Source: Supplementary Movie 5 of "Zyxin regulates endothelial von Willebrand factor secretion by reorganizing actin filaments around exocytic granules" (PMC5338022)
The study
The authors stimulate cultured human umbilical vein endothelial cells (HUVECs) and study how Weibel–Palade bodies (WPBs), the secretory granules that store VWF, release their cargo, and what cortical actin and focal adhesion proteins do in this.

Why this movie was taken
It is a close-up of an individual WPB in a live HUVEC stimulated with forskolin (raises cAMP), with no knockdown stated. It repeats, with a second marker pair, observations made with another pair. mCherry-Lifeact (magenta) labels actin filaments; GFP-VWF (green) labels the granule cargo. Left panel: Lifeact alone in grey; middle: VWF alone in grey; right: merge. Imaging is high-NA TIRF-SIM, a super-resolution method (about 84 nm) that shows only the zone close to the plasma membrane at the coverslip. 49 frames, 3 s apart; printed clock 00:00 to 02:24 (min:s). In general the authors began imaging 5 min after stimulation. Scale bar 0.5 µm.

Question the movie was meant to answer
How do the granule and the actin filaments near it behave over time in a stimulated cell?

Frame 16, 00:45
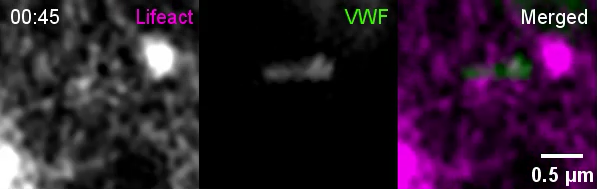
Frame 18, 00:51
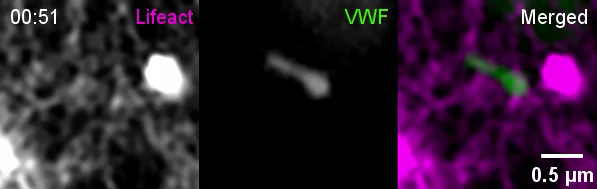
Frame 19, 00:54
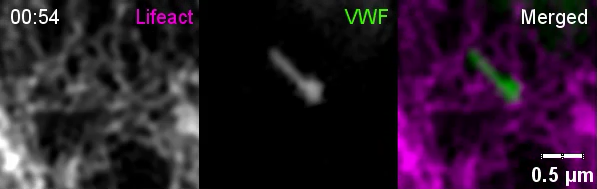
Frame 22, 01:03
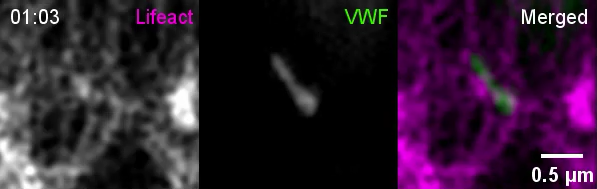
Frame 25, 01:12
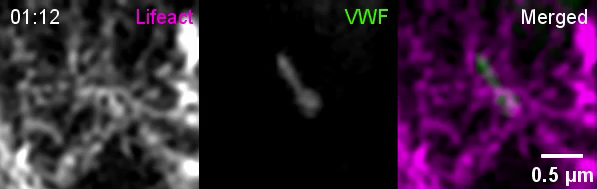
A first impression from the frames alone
The point about which the WPB pivots for about 45 s is where it later rounds up and releases VWF. Seen, estimated by eye from the sheets: from 00:45 the granule takes many angles (00:45, 00:48, 00:51, 00:54, 01:18, 01:24), yet its long axis keeps passing within about 0.1-0.15 µm of one spot on the cortex. The 01:18 and 01:21 axes cross at nearly that spot. The round body at 01:30-01:42 and the later ring sit within about 0.1 µm of it, about 0.35-0.4 µm from where the swollen head lay at 01:24. My notes described an off-centre pivot but did not link it to the release site. Inference: the pivot may be a docking or tether site chosen tens of seconds before release, possibly mid-shaft rather than at the large head. Caveat: the rod's geometric midpoint lies only about 0.1 µm from the pivot, so simple collapse to the middle could look the same. The brighter head would pull an intensity-weighted centre away from this spot.

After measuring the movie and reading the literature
Tethered granule swivels, then rounds up nearby
For about 45 seconds a rod-shaped clotting-factor granule swivels about a point one-third of the way along it, nearer its thin end, and then balls up 0.1-0.2 µm away; a second granule in the same cell swivels near one end but balls up at its middle, so the pivot does not reliably mark where a granule rounds.

A Weibel-Palade body is a stiff rod that becomes a ball when it fuses. The first reader saw this one swing about a fixed point and round up there, and suggested that the release site is chosen in advance.

What counts against that comes first. The ball forms 0.18-0.19 µm from the pivot but 0.12 µm from the rod's average middle, and shuffled pivots land closer than the real one in 87% of trials. In the other movies, 0 of 3 measurable independent granules round clearly at a pivot. The best test is the lower granule of Movie 4: it swings through about 95° near one end for about a minute, then rounds 0.07 µm from its middle and 0.41-0.47 µm from its pivot, still 0.34-0.40 µm after trial drift corrections. Movie 4's upper event is no repeat: it is this same granule, flipped (r=0.98). The pore, membrane contact and any tether protein are not imaged.

The swing itself is real in this granule. From 00:45 to 01:27 its 15 long axes cross within 0.04 µm rms of one point; none of 5,000 shuffles is as tight, though only about four turns carry the result. The steadiest point lies about 0.3 along from the thin tail; the swollen head moves most. Drift is not wholly excluded: the obvious stress fibre is blind to movement along itself, and two old VWF patches drift in different directions. Removing 5 or 10 nm per frame leaves the pivot in place (rms 0.046-0.049 µm).

The ball does form about 0.15 µm tailward of the last rod middles, which hints at collapse toward the held side. But Movie 3's ball matches the cargo centroid, and that of zyxin-depleted Movie 7 fits neither centroid nor a stable pivot. No single rule fits all four granules.

The source paper prints what appears to be this event in Supplementary Fig. 4, and its model says that actin frameworks limit granule movement; the text searched and the figures viewed do not report a pivot. Naß et al. 2022 later described WPBs fixed at one tip while the rest rotates, fusing at the Slp2-a-positive tip.

The swivel is therefore a forskolin example of known WPB tethering. A pre-chosen release site is known in kind and not demonstrated here. What remains is one granule that swings near one end but rounds at its middle, at 3 s sampling, and it deserves only modest weight.

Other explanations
1. Collapse within the granule's own footprint, near its middle, unrelated to the pivot. For: Movie 4 lower swings over 59-154° (frames 14-37, steadiest point 0.77-0.91 along), yet its body is 0.07 µm from the last midpoint and 0.41-0.47 µm from the pivot, 0.34-0.40 after trial drift correction. Main: average midpoint as close as the pivot. Against: main body 0.14-0.16 µm tailward of the last midpoints; Movies 3 and 7 also 0.15-0.16 µm off the last midpoint. About 50%.
2. Collapse to the cargo centroid. For: Movie 3, 0.01 µm. Against: main 0.18-0.23 µm off, Movie 7 0.27 µm off. About 10%.
3. Pivot is an accident of a freely moving rod. Against: shuffle and shift nulls. For: about four turns; a mobile Movie 3 rod also gave tight crossing (0.034 µm, shuffle p <0.001) without a steady point (SD 0.152 µm). About 18%.
4. Drift makes the pivot. Corrections leave it, but local movement is not excluded. About 7%.
5. Caging by actin rather than a point tether: the source model says frameworks limit granule movement, and MyRIP-actin restricts WPB motion. Actin-frame crossing is looser (0.061 v 0.039 µm), weakly against. About 25%, overlaps the main account.
These shares overlap and are not meant to sum to 100%.

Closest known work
PMC9167223 (Naß et al. 2022; relevant Results opened): HUVEC, VWF-EGFP, TIRF plus epifluorescence, histamine. Same: tip nearest the membrane stays fixed while the rest rotates; fusion at a Slp2-a-positive tip; distal rod collapses into that spot; 9 of 267 fusions unambiguously lateral. Differs: histamine, not forskolin; no pivot-to-body distance in the passages read. Left as new: only a forskolin example and one granule whose ball forms away from its swivel end. PMC4169479 (passages opened): rod-to-sphere collapse 30-200 ms after pore opening; no pivot found. PMC4760305 (passages opened): MyRIP-actin binding restricts WPB motion. PMC7442956 (abstract only): PI(4,5)P2 enriched at contact sites at fusion.

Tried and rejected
My first draft said drift was excluded by the stress fibre; withdrawn, because movement along the fibre is invisible to it, and VWF patches were tracked instead. Frame-by-frame actin correction loosens the crossing. Movie 4's upper event as a repeat: rejected, same granule flipped. Its first automatic fit included the white arrow; redone, body at (232,125). Movie 7's first fit included round frames; redone on frames 1-16. One script failed. Movie 2 events inspected only.

